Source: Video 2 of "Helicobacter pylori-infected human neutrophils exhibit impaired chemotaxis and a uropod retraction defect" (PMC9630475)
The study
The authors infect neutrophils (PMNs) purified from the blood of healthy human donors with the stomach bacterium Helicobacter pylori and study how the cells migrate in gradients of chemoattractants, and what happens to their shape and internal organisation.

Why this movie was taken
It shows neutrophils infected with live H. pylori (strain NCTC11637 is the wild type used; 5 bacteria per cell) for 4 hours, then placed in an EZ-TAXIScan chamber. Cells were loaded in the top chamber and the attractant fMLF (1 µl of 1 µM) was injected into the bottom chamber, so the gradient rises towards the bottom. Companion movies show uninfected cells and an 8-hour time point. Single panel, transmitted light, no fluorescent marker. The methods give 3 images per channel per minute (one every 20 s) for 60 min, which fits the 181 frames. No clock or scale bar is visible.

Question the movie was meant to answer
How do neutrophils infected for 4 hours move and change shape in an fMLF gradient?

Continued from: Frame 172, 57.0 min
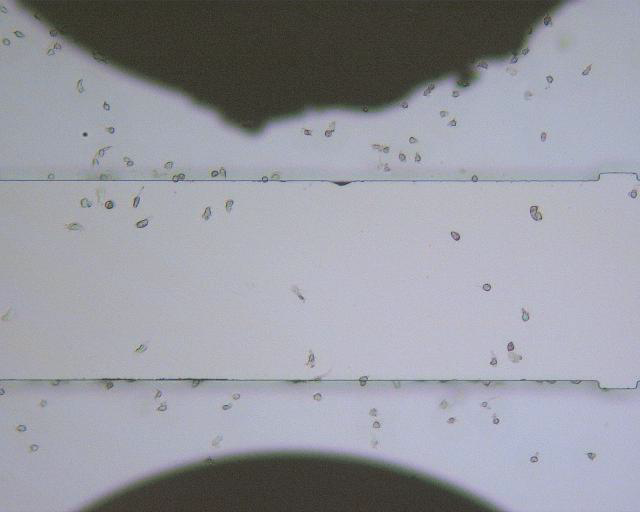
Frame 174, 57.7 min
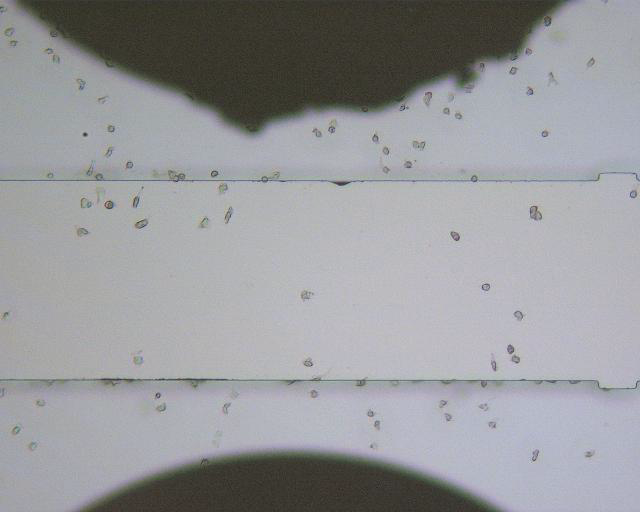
The infected neutrophils keep climbing where they hold one front, but shape recovery still does not guarantee progress. The oblique mid-gap spindle does not sustain its spurt: within 20 seconds it broadens with a ragged rear, then rounds up lumpily, gaining only about 3 µm (260 µm gap assumed). Its dominant actin-rich front was probably not stably reinforced. The former wrong-way cell forks at its loading-side end, then rounds up and shifts about 9 µm sideways with no up-gradient gain. Its retreat has stopped, but the realignment I suggested is not yet secure.

The forked cell near the far edge turns crosswise and pulls into a compact body, a likely prelude to choosing a new front. Another oblique cell near that edge becomes pale and gains about 15 µm.

A fresh entrant crosses the loading edge, covering about 20 µm in 40 seconds, and the two before it make about 16–20 µm/min, one stretching and one flattening. In the touching pair, the paler cell recompacts and both barely advance.

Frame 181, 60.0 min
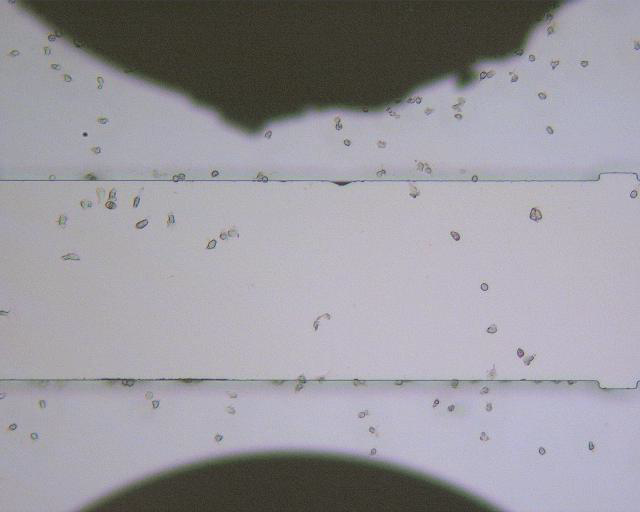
At the end of the hour, the infected neutrophils still enter and read the fMLF gradient. Four new cells cross the loading edge; one climbs about 40 µm in under two minutes, and another, seen inside the gap from 58.7 min, covers about 40 µm in 80 seconds, or roughly 30 µm/min (260 µm gap assumed). The previous entrant keeps about 25 µm/min and draws level with two older cells, the slower making 12–13 µm/min.

The lumpy mid-gap cell stretches by 58.7 min, then arches into two lobes joined by a thin bridge, yet gains about 30 µm. Competing actin-rich fronts therefore need not halt progress if both retain a forward bias.

The former wrong-way cell first slides sideways, then climbs nearly 20 µm, mostly after 58.7 min, which supports a temporary steering failure. The compacted cell near the far edge also reaches that edge, whereas a touching pair nearby shifts mainly sideways.

The long-arrested cells remain fixed. At four hours, then, chemotaxis persists alongside unstable polarity and arrest; attributing these to infection requires the uninfected comparison.

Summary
Neutrophils climb fMLF gradients by biasing actin-rich protrusion at one front, probably through FPR1 and Rac, while RhoA, myosin II contraction and adhesion release retract the rear (shown for mouse neutrophils in PMC3808352). The infected cells began at the loading edge. The fastest crossed by about 10.7 min at 20–25 µm/min, assuming a 260 µm gap. By 14–17 min many cells in the gap trailed thin tails. Some tails were released suddenly; one such cell rose from about 6 to 10 µm/min, but a stationary cell lost its tail and stayed put.

From about 10 min, and repeatedly after 20 min, single fronts gave way to arches or two lobes. One split lasted more than five minutes; another collapsed within 20 seconds. Split cells often slowed, then recovered, although one arched cell at 60 min had still gained about 30 µm. Some cells travelled sideways, and one that came back over the far edge at about 48 min backed some 85 µm down-gradient before recovering. A minority of entrants stayed arrested, many within the loading-side third of the gap. New entrants kept climbing at 20–30 µm/min to the end.

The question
After four hours of infection, most cells that enter the gap still migrate toward fMLF, but with very uneven speed, steering and shape. Between 0 and 17 min the starting band spreads across the gap; cells in view beyond the far edge rise from about 7 at 14 min to about 27 at 31.7 min, then stay near that number as entry continues and cells leave view. Tails are clearest at 14–17 min; arches and two-lobed bodies appear at 10.7, 14, 22, 31.7, 39.3 and 60 min. Rounded or elongated cells remain fixed from 31.7 to 60 min.

This movie has no control, scale bar or visible bacteria, and internal organisation is unresolved. In the uninfected four-hour companion, the median cell keeps the same pace (about 0.4 of the gap at 7.7 min and 0.65 at 14 min in both). Its band stays tighter, its furthest tracked cell is only two-thirds across at 10.7 min, and long thin tails are fewer in the early wave. Arches and two-lobed cells occur there too, so they are not specific to infection. The infected eight-hour companion advances more slowly and keeps long tails throughout. One movie per condition can suggest, not prove, that infection first spreads out speeds and weakens rear release.

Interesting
First, long tails are common in the early infected wave and rarer later: about 17% of isolated cells at 7–17 min against 6% at 40–60 min. The uninfected companion lacks this early excess. Early entrants may adhere more strongly, or the gradient or surface may change. I am moderately sure of the trend, unsure of its cause. Score every entrant's shape by entry time in replicates, with integrin blockade and a fluorescent tracer for the gradient.

Second, a cell can split its front for minutes and then become one of the fastest nearby (39.3–47 min). Front competition therefore seems reversible and separate from motor damage. I am confident of the recovery, not of the mechanism. Image Rac activity, F-actin and myosin in infected and uninfected cells.

Third, cells meet pale bodies near the loading edge with different outcomes: one entrant merged with a cluster at 28 min and left within two minutes, while the resident cell stayed to the end. The pale bodies could be flattened or dying cells that hold or attract neighbours. I am confident of contact, but attraction and engulfment are guesses. Use death dyes, membrane labels, labelled bacteria and LTB4-receptor blockade.

